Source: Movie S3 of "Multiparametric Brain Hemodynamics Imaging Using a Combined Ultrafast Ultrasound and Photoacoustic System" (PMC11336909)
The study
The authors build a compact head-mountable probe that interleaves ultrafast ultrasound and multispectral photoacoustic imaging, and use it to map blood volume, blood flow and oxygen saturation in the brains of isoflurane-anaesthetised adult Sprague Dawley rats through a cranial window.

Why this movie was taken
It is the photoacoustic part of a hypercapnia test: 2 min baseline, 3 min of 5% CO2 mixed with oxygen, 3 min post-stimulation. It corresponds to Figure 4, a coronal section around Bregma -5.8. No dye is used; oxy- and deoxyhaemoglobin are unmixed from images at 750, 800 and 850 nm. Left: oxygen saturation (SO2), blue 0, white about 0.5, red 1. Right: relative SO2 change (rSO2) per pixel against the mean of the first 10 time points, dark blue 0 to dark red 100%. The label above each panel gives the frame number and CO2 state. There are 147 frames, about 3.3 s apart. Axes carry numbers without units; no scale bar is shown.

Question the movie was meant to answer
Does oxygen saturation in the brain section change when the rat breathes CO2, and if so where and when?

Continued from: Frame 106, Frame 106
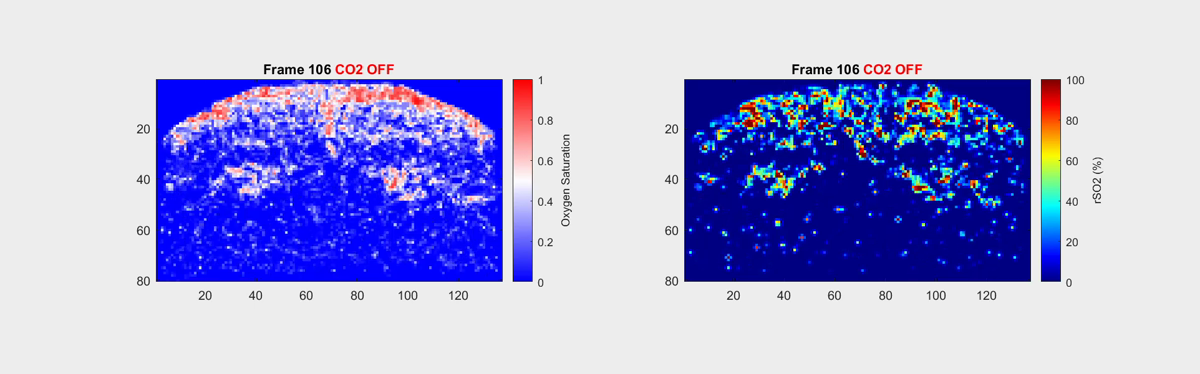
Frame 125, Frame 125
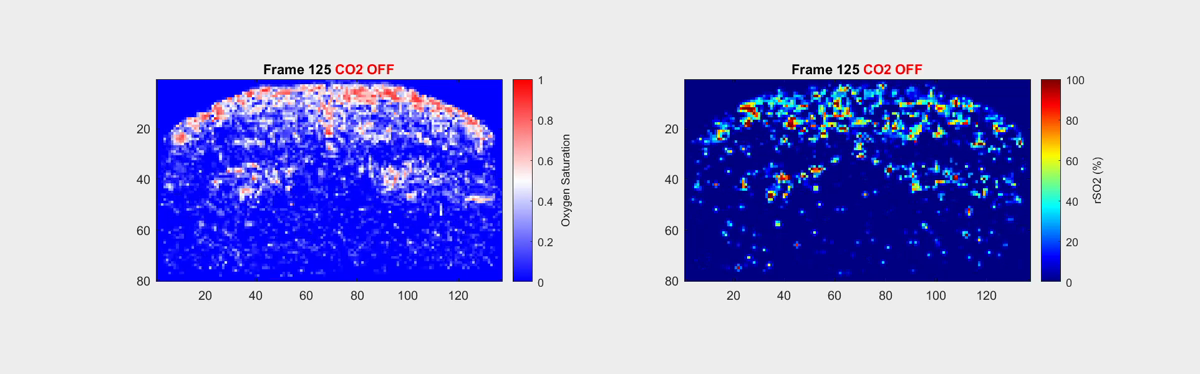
The cortex moves back toward its resting oxygen level in swings rather than a steady decline, over about a minute without CO2. The rebound holds for roughly 10-15 s, then fades to a trough about 75 s after CO2 stopped. A second rise follows within 10 s, as strong as the rebound: rSO2 patches connect across both hemispheres and around the midline, foci reach the top of the scale, and the deep zones fill. It collapses to a trough about 100 s after CO2 stopped, before a modest recovery. These peaks are weaker than the best ones during CO2, so arterioles have probably regained much of their tone as CO2 cleared, while the slow swings continue.

The troughs still leave rSO2 fragments across both cortices and cores in the deep zones, although SO2 is close to its baseline troughs. Residual dilation is likely, because the companion movie shows cortical blood volume levelling off about a quarter above baseline, yet it does not follow the second rise.

The deep zones keep compact foci at the last trough and hardly change as cortex recovers. That could mean partly independent regional behaviour, but it is close to the flicker. The narrow midline structure breaks into fragments, so its gain is fading too.

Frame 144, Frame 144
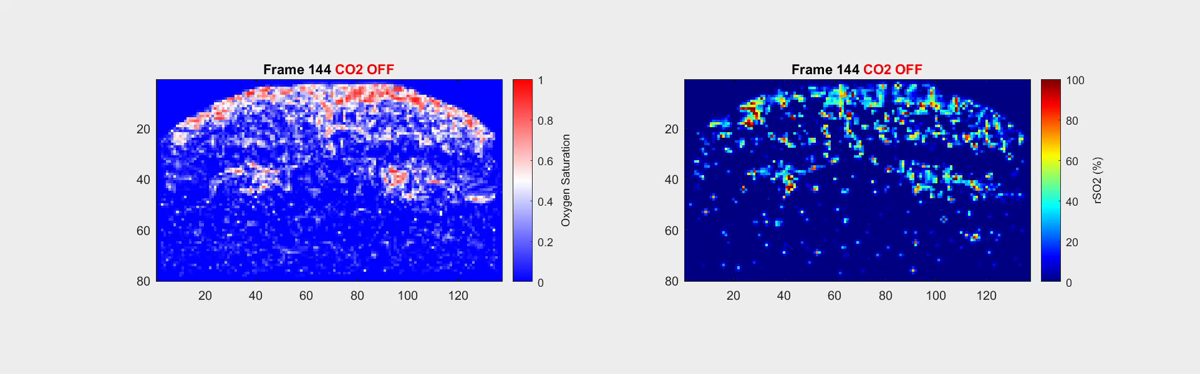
The cortex and deep oxygenated zones swing strongly again more than 2 min after CO2 stopped, then fall to a low, fragmented state. Oxygenation climbs within 10 s, eases over the next 10 s, and renews to a broader peak about 145 s after CO2 stopped. SO2 rises in the surface arc, the tissue beneath and the deep zones. Most of the gain is lost over the next 20 s, mainly in the second half, and only slight, uneven recovery follows. The two peaks lie about 23 s apart, close to the spacing of the first baseline swings.

Superficial foci again reach the top of the rSO2 scale, so these peaks exceed the earlier ones since CO2 cleared. Blood volume in the companion movie stays about a fifth to a third above baseline and shows no matching pair of swings. Residual dilation may thus keep the mean up, but it is a poor explanation for the peaks; anaesthetic drift, breathing-related arterial-oxygen changes or laser shifts remain candidates. The latest troughs lie near baseline but keep fragments in cortex and deep zones. The case for CO2 therefore rests on its sustained raised floor, not on peak height.

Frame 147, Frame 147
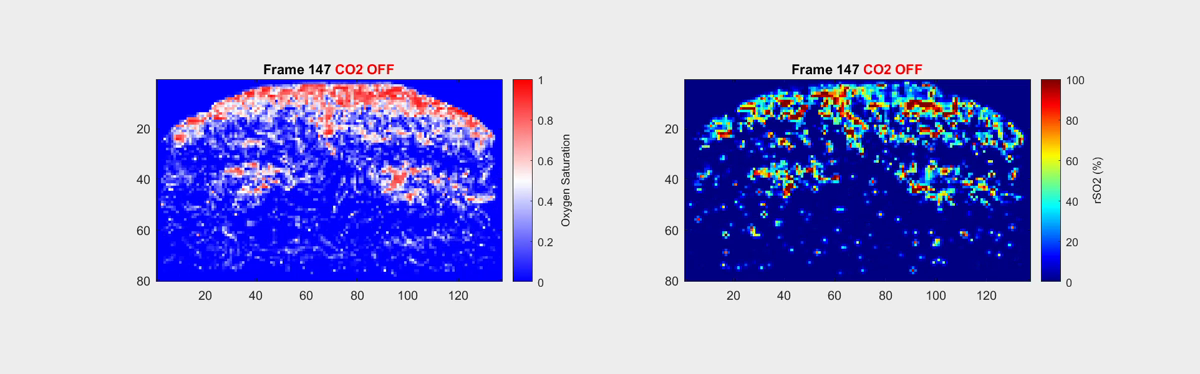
The cortex and deep oxygenated zones surge in oxygen once more, so the movie ends about 3 min after CO2 stopped with the brain still short of a steady resting level. Over about 10 s, the superficial and midline cortex gain first, the deep zones join mainly in the second step, and the last step adds less. rSO2 again reaches the top of its scale in superficial foci in both hemispheres, while SO2 rises along the surface arc.

The surge comes some 40 s after the last broad peak, so the spacing remains irregular. Blood volume and flow in the companion movies do not rise with it, which makes a slow flow wave an unlikely cause and favours a shared arterial-oxygen or laser shift. The midline streak brightens along with the cortex, so no venous delay can be made out. Ventral specks also multiply, but as at the start this fits less averaging at the end of the series and says little about the cause.

CO2 probably raised oxygenation in the cortex and deep zones from roughly 50 s, but swings this large without CO2 mean one run cannot cleanly separate it from spontaneous fluctuation.

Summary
Pial arteries and penetrating arterioles supply the cortex, and haemoglobin saturation reports the balance between oxygen delivery and use. Light fades with depth, so the ventral brain cannot be judged. Before CO2 (0-120 s), the surface vessels are well oxygenated, and the cortex and deep zones, probably hippocampal or neighbouring vessels, swing up and down together, starting with a dip near frame 5. Later peaks come about 25-40 s apart. A third rise begins just before CO2 and subsides by frame 47 (about 152 s) with CO2 on. From about 50 s into CO2, oxygenation rises and swings around a higher floor, with broad peaks about 100 and 145 s in, probably because dilated arterioles push flow ahead of oxygen use. Mean cortical SO2 goes from about 0.33 before CO2 to 0.44 in frames 52-90. The gain largely collapses about half a minute after CO2 stops (frame 101, about 330 s), then rebounds. Swings continue to the end (frame 147, about 482 s), around a mean near 0.38.

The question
The movie answers this partly. Oxygen saturation does rise during CO2, mainly in dorsal cortex and more patchily in the deep zones of both hemispheres. The rise appears by frame 52 and keeps a raised floor through most of frames 52-90, then largely falls by frame 101. However, frame 47 shows little sustained gain some 30 s into CO2, and frames 18 and 147 show connected rises without it, so peak height does not identify a CO2 response. The evidence is the sustained floor, in one animal and one run. The paper's companion movies of the test support a vascular cause for that floor: cortical blood volume begins rising about 10 s after CO2 starts, roughly doubles by its end and falls within about a minute to a quarter above baseline, and flow rises too. They do not show the swings. Oxygen in the gas could contribute, rSO2 hides decreases, and the early dip lowers the rSO2 reference.

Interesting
First, the cortex and deep zones share slow oxygen swings before, during and after CO2 that blood volume and flow do not follow. I am fairly sure they occur in the signal, but doubt that they are flow waves. Even the weak ventral signal moves slightly in step with them, which suits a shared arterial-oxygen or laser shift, though smoothing of the volume movie could hide small waves. Record arterial saturation, pressure, breathing and laser energy alongside faster imaging, and repeat on a blood phantom.

Second, oxygenation and blood volume part company at both ends of CO2. Volume is already up by about a quarter at frame 47 while SO2 is in a trough, and it keeps falling through frames 101-106 while SO2 rebounds. Venous saturation may lag or be offset by arterial changes, or the swings may simply mask the response. Confidence in the mismatch is fair, in its cause low. Average several CO2 blocks, with both signals locked to the switch.

Third, oxygenation surges again more than 2 min after CO2 stops (up to frame 147), while volume stays about a fifth to a third above baseline. Residual dilation or anaesthetic drift could hold the mean up, but the surges themselves are unexplained. Longer recovery and sham-gas runs, with blood gases measured, would test it.

